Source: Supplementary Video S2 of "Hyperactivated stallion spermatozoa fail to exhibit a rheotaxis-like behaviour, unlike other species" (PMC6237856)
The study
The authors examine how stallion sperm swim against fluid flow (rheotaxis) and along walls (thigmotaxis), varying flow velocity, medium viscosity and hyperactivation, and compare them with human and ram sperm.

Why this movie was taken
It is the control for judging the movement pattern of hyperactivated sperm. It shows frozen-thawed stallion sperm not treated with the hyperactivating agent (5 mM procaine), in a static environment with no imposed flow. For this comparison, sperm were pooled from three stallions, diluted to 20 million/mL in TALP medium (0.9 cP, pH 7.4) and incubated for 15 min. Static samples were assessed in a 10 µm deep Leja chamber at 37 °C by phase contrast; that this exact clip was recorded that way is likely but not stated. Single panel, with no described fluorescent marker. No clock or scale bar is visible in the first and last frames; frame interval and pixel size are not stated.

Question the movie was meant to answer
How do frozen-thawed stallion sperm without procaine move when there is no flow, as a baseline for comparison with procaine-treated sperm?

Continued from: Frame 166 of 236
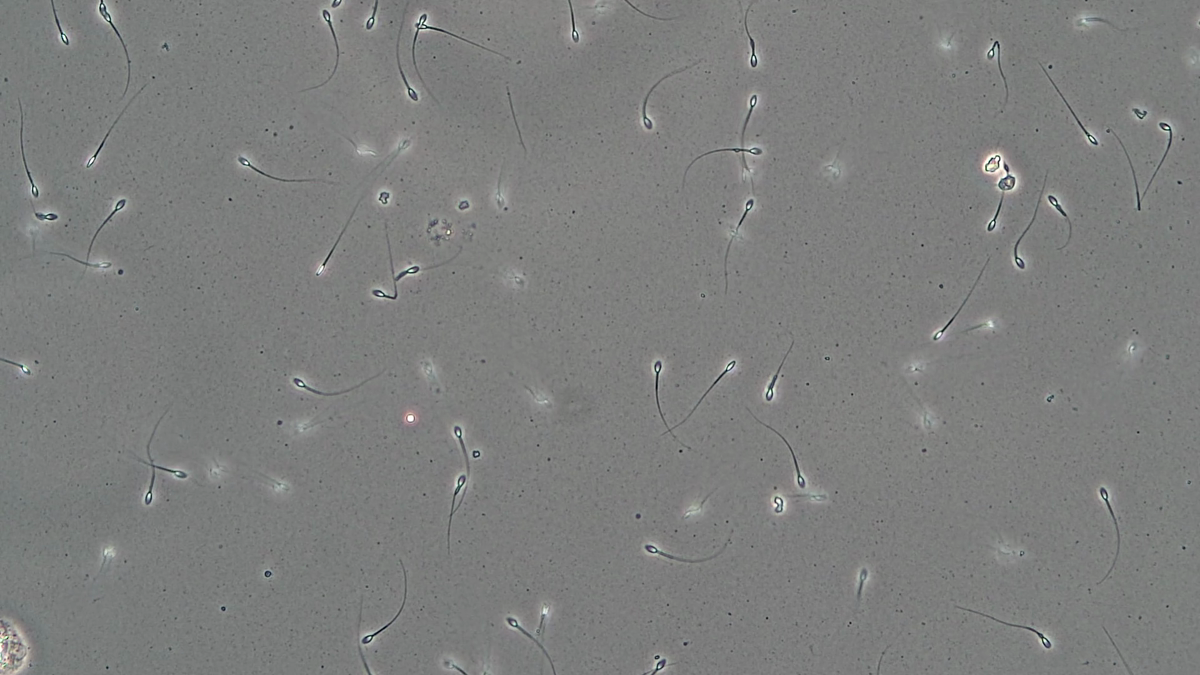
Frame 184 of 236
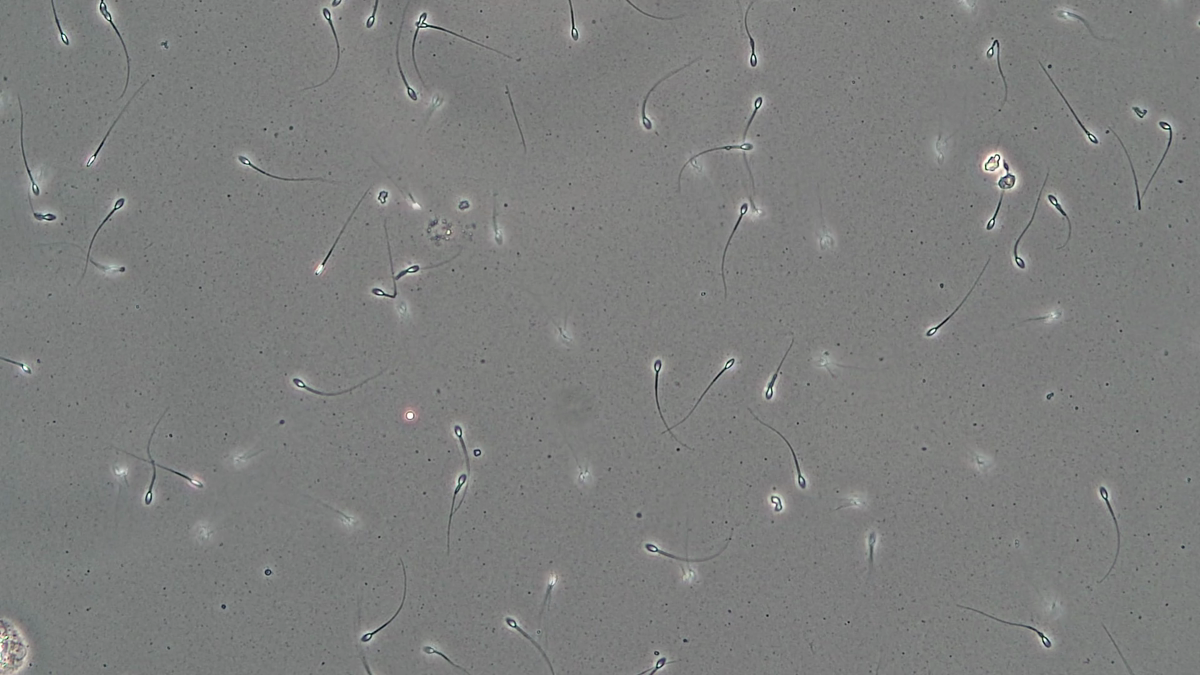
The motile sperm keep beating persistently, so each tends to hold its own style of path. The swimmer left of the two round bodies continues the arc noted earlier, going from down-left to downward and then slightly rightward. It has now turned well over a right angle in one sense without obvious contact, as expected from a steady beat asymmetry. Just below those bodies, another cell advances over half a sperm length almost straight, alternating between a splayed and a thin-tailed outline, which again fits rolling that averages asymmetry out.

Below the crossing pair at upper centre, a slowly descending sperm draws level with an immotile sperm's head, which shifts gradually aside, probably pushed by contact or nearby flow. By contrast, a swimmer crossing an immotile tail near the lower centre leaves that tail's shape essentially unchanged, suggesting separation in depth.

The slow cell at the left gains about a fifth of a length, so its weak motor output also persists.

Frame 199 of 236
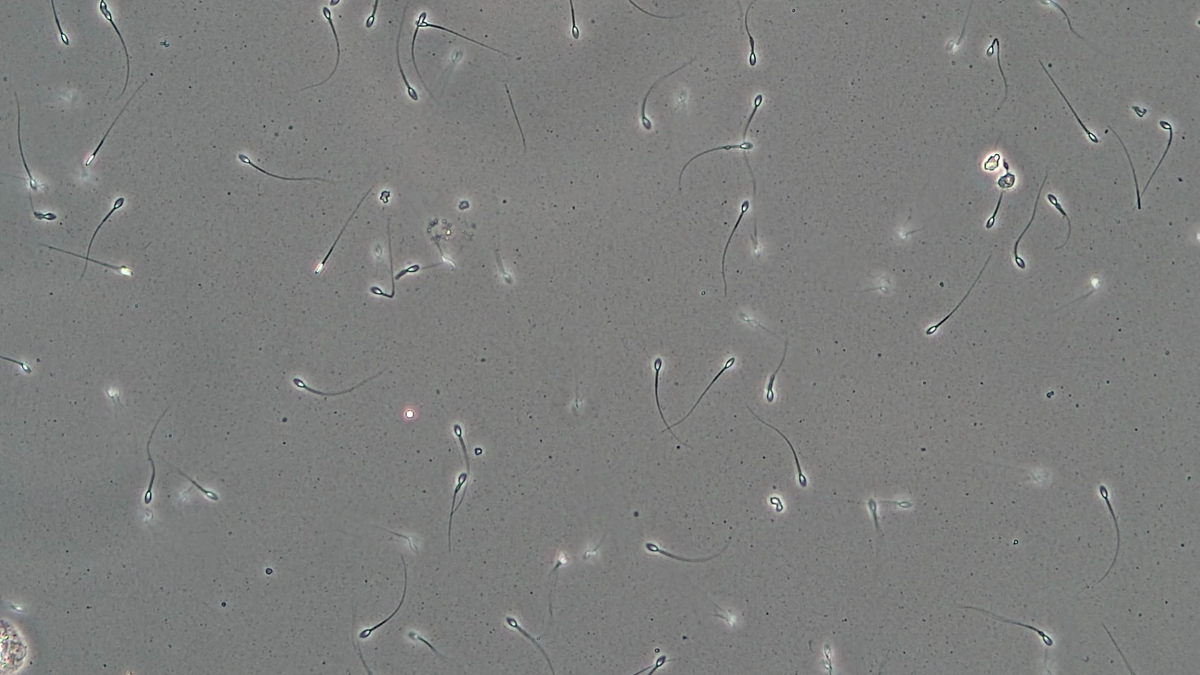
The motile sperm keep their individual beat patterns, and one now shows how far a persistent asymmetry can carry a cell. The swimmer left of the two round bodies goes on turning in the same sense, from steeply downward to mostly rightward. Together with its earlier arc this makes roughly a half-circle without obvious contact. Others hold nearly straight lines: below the crossed-tail pair one descends about three-quarters of a sperm length, while a sperm leaving the looped body's side covers about half a length sideways, passing ahead of a slower, upward-moving cell.

Another swimmer crosses the tail tip of an immotile sperm right of the crossed-tail pair. That tail becomes slightly more bent, perhaps through contact or the swimmer's flow.

The creeper at the left barely advances as its blurred flagellum sharpens into an almost straight line and stays so, suggesting another pause in its axoneme. The slow cell below still gains about a fifth of a length, so weak cells differ in how continuously they beat.

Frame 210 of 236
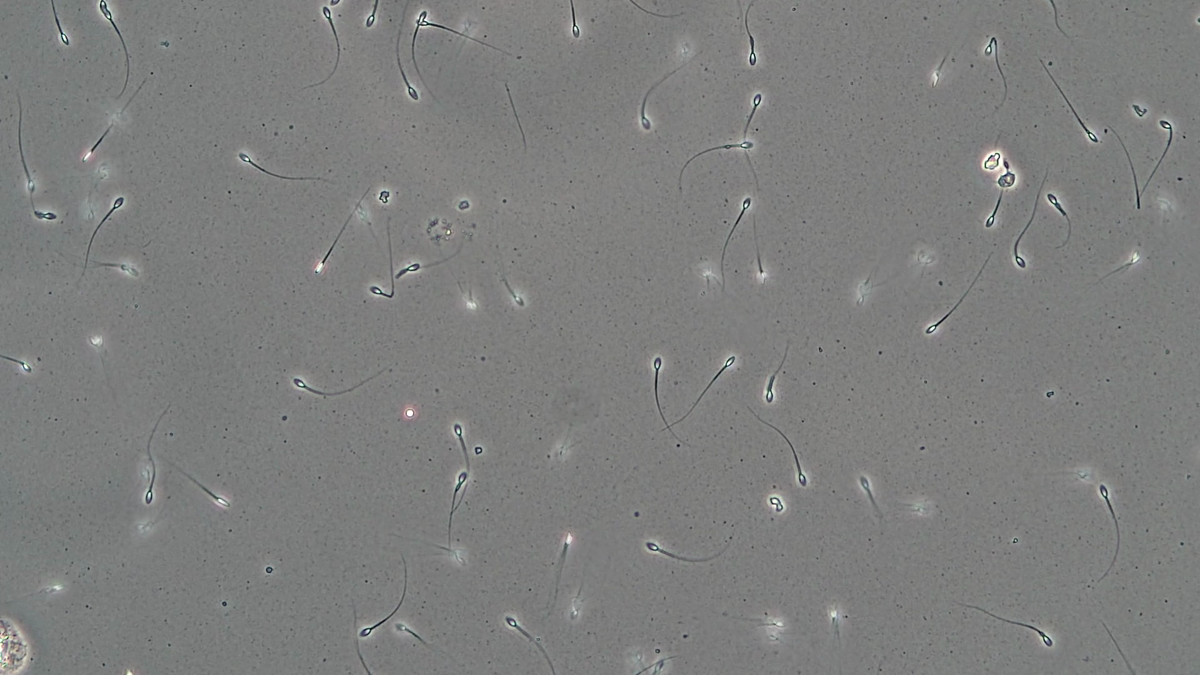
The motile sperm continue to swim without changing style, and the curved swimmer beside the two round bodies turns further than before. Mostly rightward at first, it now bends upward in the same sense, bringing its arc to roughly three-quarters of a circle. Another sperm crosses it heading down-left, with no obvious deflection of either. Such opposite travel in one spot again excludes a current; a persistent beat asymmetry, perhaps maintained near a wall, best explains the loop.

Output still differs between neighbours. Below the stacked pair, one sperm rises about a quarter of a length while its companion descends more than half and veers slightly. A third covers over half a length to that pair's tail tip, which keeps its shape.

At the left, the creeper's straight flagellum blurs again while its head barely advances. Renewed axonemal beating is likely, supporting a pause, though defocus could contribute. The slow cell below still edges forward, and most focused sperm remain immotile.

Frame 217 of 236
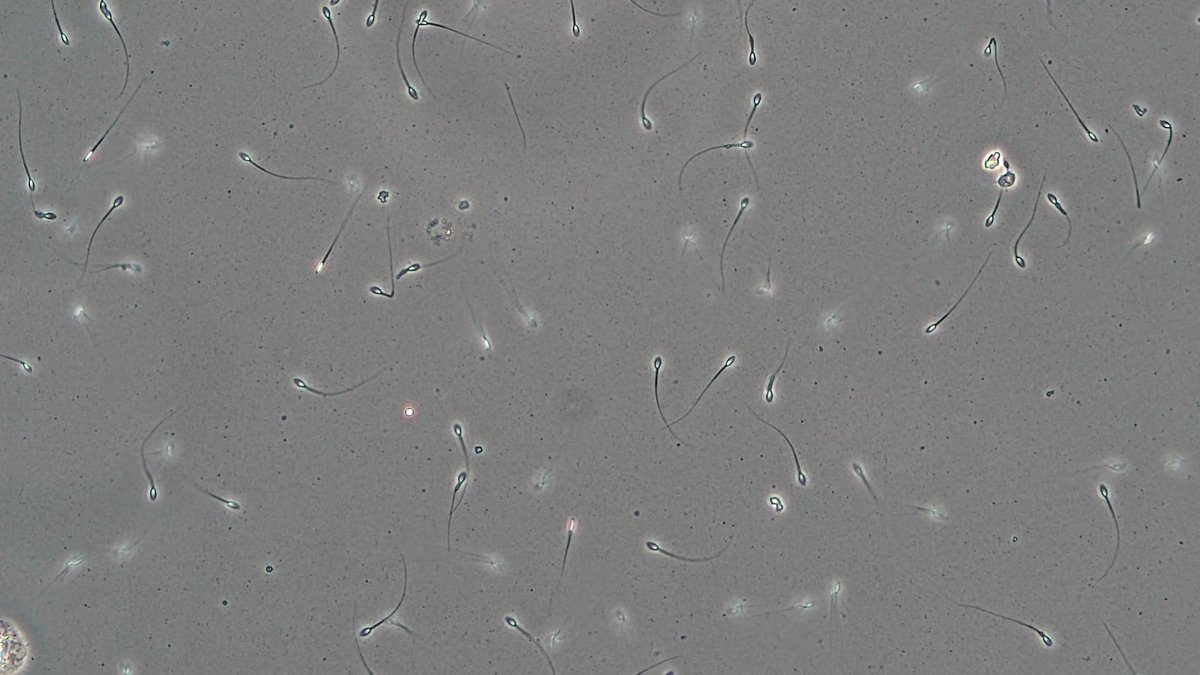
The motile sperm keep propelling themselves at unequal speeds, so the baseline remains one of persistent but graded motor output. Above the stacked pair, two swimmers descend in roughly the same direction, one covering nearly half a sperm length and the other about a quarter. Near the lower centre, two overlapping sperm separate in opposite directions with no obvious turn, again fitting passage at different depths.

The curved swimmer left of the two round bodies climbs, its heading going from up and to the right to almost straight up. It still turns in the same sense, somewhat less sharply per distance than before, so its beat asymmetry persists even if its strength may vary.

At the left, an immotile sperm's flagellum bows outward as a swimmer leaves its side, probably from contact or local flow on a compliant but unpowered tail. By contrast, a slow sperm reaches another immotile cell's midpiece at lower left without visibly changing its tail. The creeper's flagellum stays blurred while its head barely advances, giving little thrust.

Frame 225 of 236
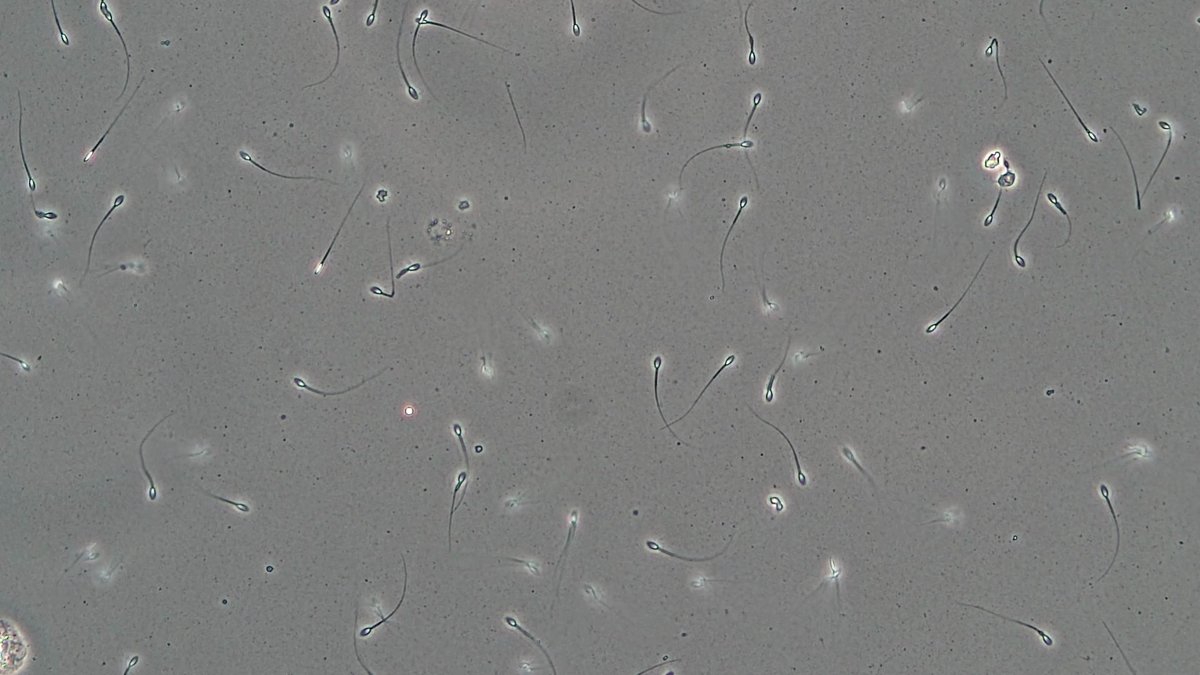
Beating seems to falter and resume in weak sperm while the steady swimmers carry on, so a single snapshot would undercount working axonemes. Near the upper centre, the arced sperm, apparently the hooked-tail cell followed earlier, loses its sharp tail outline while its arc is kept and its head barely moves, which could be another beating bout or a brief lift. Near the lower centre, the sperm that had been rising slowly shows a sharp, straight tail for most of the interval and advances at about half its earlier rate; then its tail blurs and splays. It may have paused, or turned edge-on. Neighbours at the same level stay sharp, ruling out a whole-field focus change.

Left of the two round bodies, the curved swimmer bends past vertical and starts back toward where its loop began. Below the crossing pair at upper centre, a descending swimmer goes from splayed to narrow with a bright head and back to splayed, again fitting rolling. At lower left, the slow sperm seems to have passed the immotile midpiece without bending it, favouring separation in depth. At the far right, two swimmers converge and overlap. The creeper's flagellum still blurs with almost no headway.

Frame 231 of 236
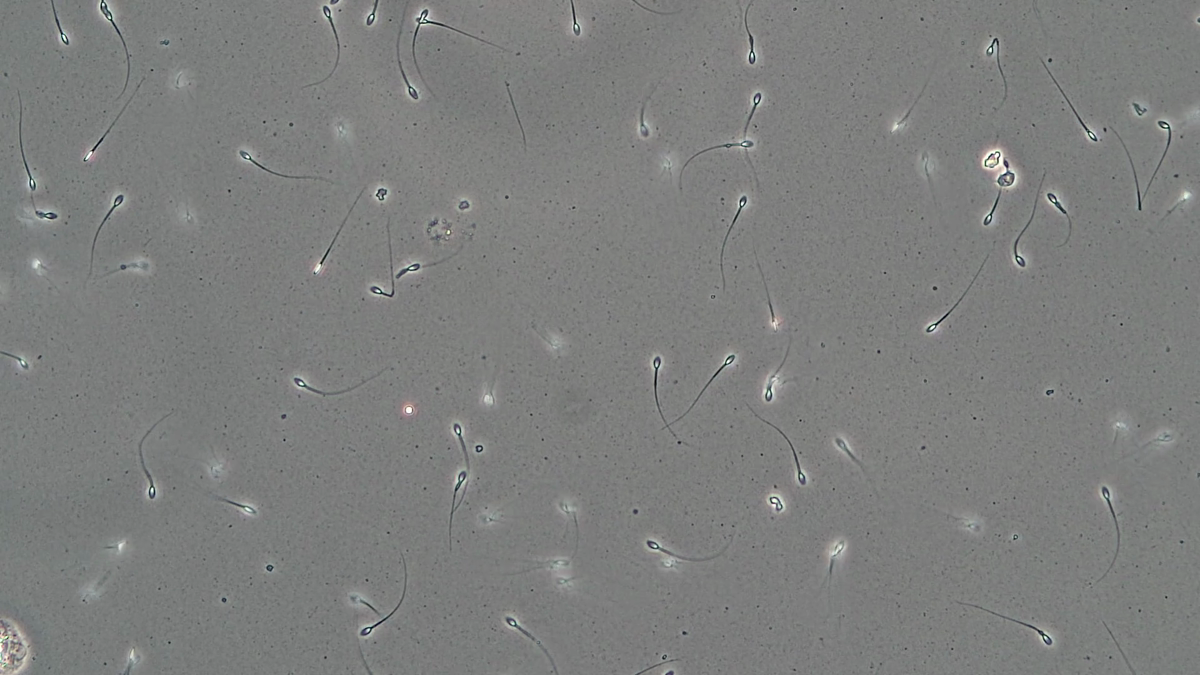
The motile sperm keep beating, but one now suggests that propulsion can stall even in a free swimmer. The descending cell below the crossing pair at upper centre advances with a splayed tail, then nearly halts for the second half of the interval with its flagellum held as a thin line. Its axoneme may have paused, so I was too quick to read every narrow outline as rolling, though an edge-on turn remains possible. The bright cell near the lower right still alternates between fan and line while edging forward, where rolling remains plausible.

The slowly rising sperm at lower centre keeps a blurred tail and creeps head-first at its earlier rate, which supports renewed beating.

Encounters again deflect little. The overlapping pair at the far right separates, and two oppositely heading swimmers converge at lower centre. Another reaches an immotile sperm beside the crossed-tail pair without displacing its head, as expected if it passes at another depth.

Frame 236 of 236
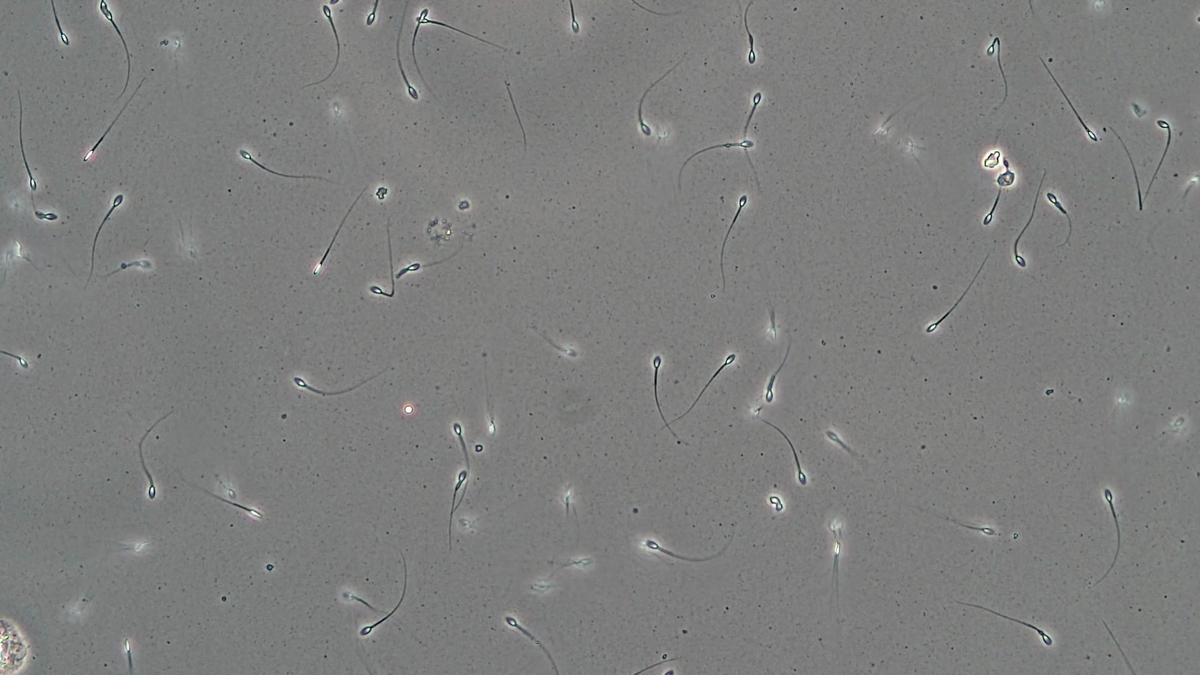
The motile sperm keep self-propelling to the end. The curved swimmer left of the two round bodies arrives close to where its arc was first seen, having turned nearly a full circle in one sense. The descending cell below the crossing pair at upper centre switches from a thin outline to splayed, thin and splayed again while barely advancing. Its axoneme is therefore probably beating and the pause was brief at most, though rolling or weak thrust could also explain that stall. Near the upper centre, the hooked-tail sperm regains a sharp arc; over the whole movie its head has crept forward by almost half a sperm length, so it is a very slow swimmer rather than a fixed cell.

At lower centre, the two converging swimmers pass and separate in opposite directions with no obvious turn. Another crosses an immotile head without displacing it, again favouring separation in depth.

The untreated baseline is a mixture: many immotile cells, a few beating weakly or in bouts, and swimmers on independent straight, curved or circular courses without shared orientation. Their sustained travel argues against widespread hyperactivated thrashing, although blur hides much of the flagellar waveform.

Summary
Each motile stallion sperm is driven by dynein in its axoneme, powered by ATP, which bends the flagellum and pushes the cell head-first. With no flow, the swimmers kept independent headings from frame 13 to frame 236, often in opposite directions side by side, which excludes bulk drift. Most sharply focused sperm stayed immotile, probably from freeze-thaw damage. Between these extremes, slow cells at the left gained only about a fifth of a sperm length per interval (frames 110–199), while faster neighbours covered half to two lengths. Some swimmers went nearly straight, with alternating fan and line outlines that suggest rolling. Others circled: one completed a full circle by frame 110, another left the small looped body, returned to it by frame 149 and began a second lap, and a third turned through almost a full circle from frame 149 to 236. Paths usually crossed without deflection, probably at different depths, although slow cells displaced immotile neighbours (frames 129–166). The hooked-tail sperm alternated between blurred and sharply arced states and crept forward by almost half a sperm length in all. Frame interval is not stated and some recording time seems skipped just before frame 149, so absolute speeds remain unknown.

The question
The movie answers this partly. Without procaine or flow, the motile sperm swim mostly progressively, on straight to circular courses without shared orientation (frames 13–236). The straight paths at frames 149 and 199 and the full circles at frames 110, 149 and 236 show the range. Alongside them are many immotile sperm, slow creepers and a few cells beating with little headway. Sustained travel argues against widespread hyperactivated thrashing. The study's companion movie of procaine-treated frozen-thawed sperm supports this: there, moving cells show deeply hooked flagella and mostly stay within half a sperm length over 40 frames, whereas here they typically cover more than one, along straighter tracks. However, blur hides most flagellar waveforms, so beat amplitude and symmetry cannot be measured, and the circling swimmers probably have asymmetric beats even without the drug. Without timing or scale, speeds cannot be compared.

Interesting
The hooked-tail sperm appears to beat in bouts, holding an arc between them (frames 38–81, 225–236). Its dynein regulation or ATP supply may fluctuate, so snapshots would undercount living cells. I am moderately confident for the early bouts, where the tail outline doubles and swings, and less so for the last, where the arc keeps its shape and defocus could mimic beating. High-speed imaging with calcium and membrane-potential dyes would test it.

Swimmers circle in both senses, and the clearest circlers each keep one sense throughout (frames 1–110, 38–217, 149–236). In mouse sperm that do not roll, the side of the head facing the glass sets the sense (PMC4354980), so stallion sperm held flat against one wall or the other may behave alike. The turning is clear, but its cause is uncertain. Three-dimensional tracking with head orientation would separate these.

Most fast swimmers are blurred, whereas immotile and slow cells are often sharp (frames 13, 129, 236). Weak cells may settle on one surface while strong ones swim at another depth, so a single focal plane could bias motility counts. I am fairly confident of the focus difference, less so of settling. Focus stacks, viability staining and inverting the chamber would test it.

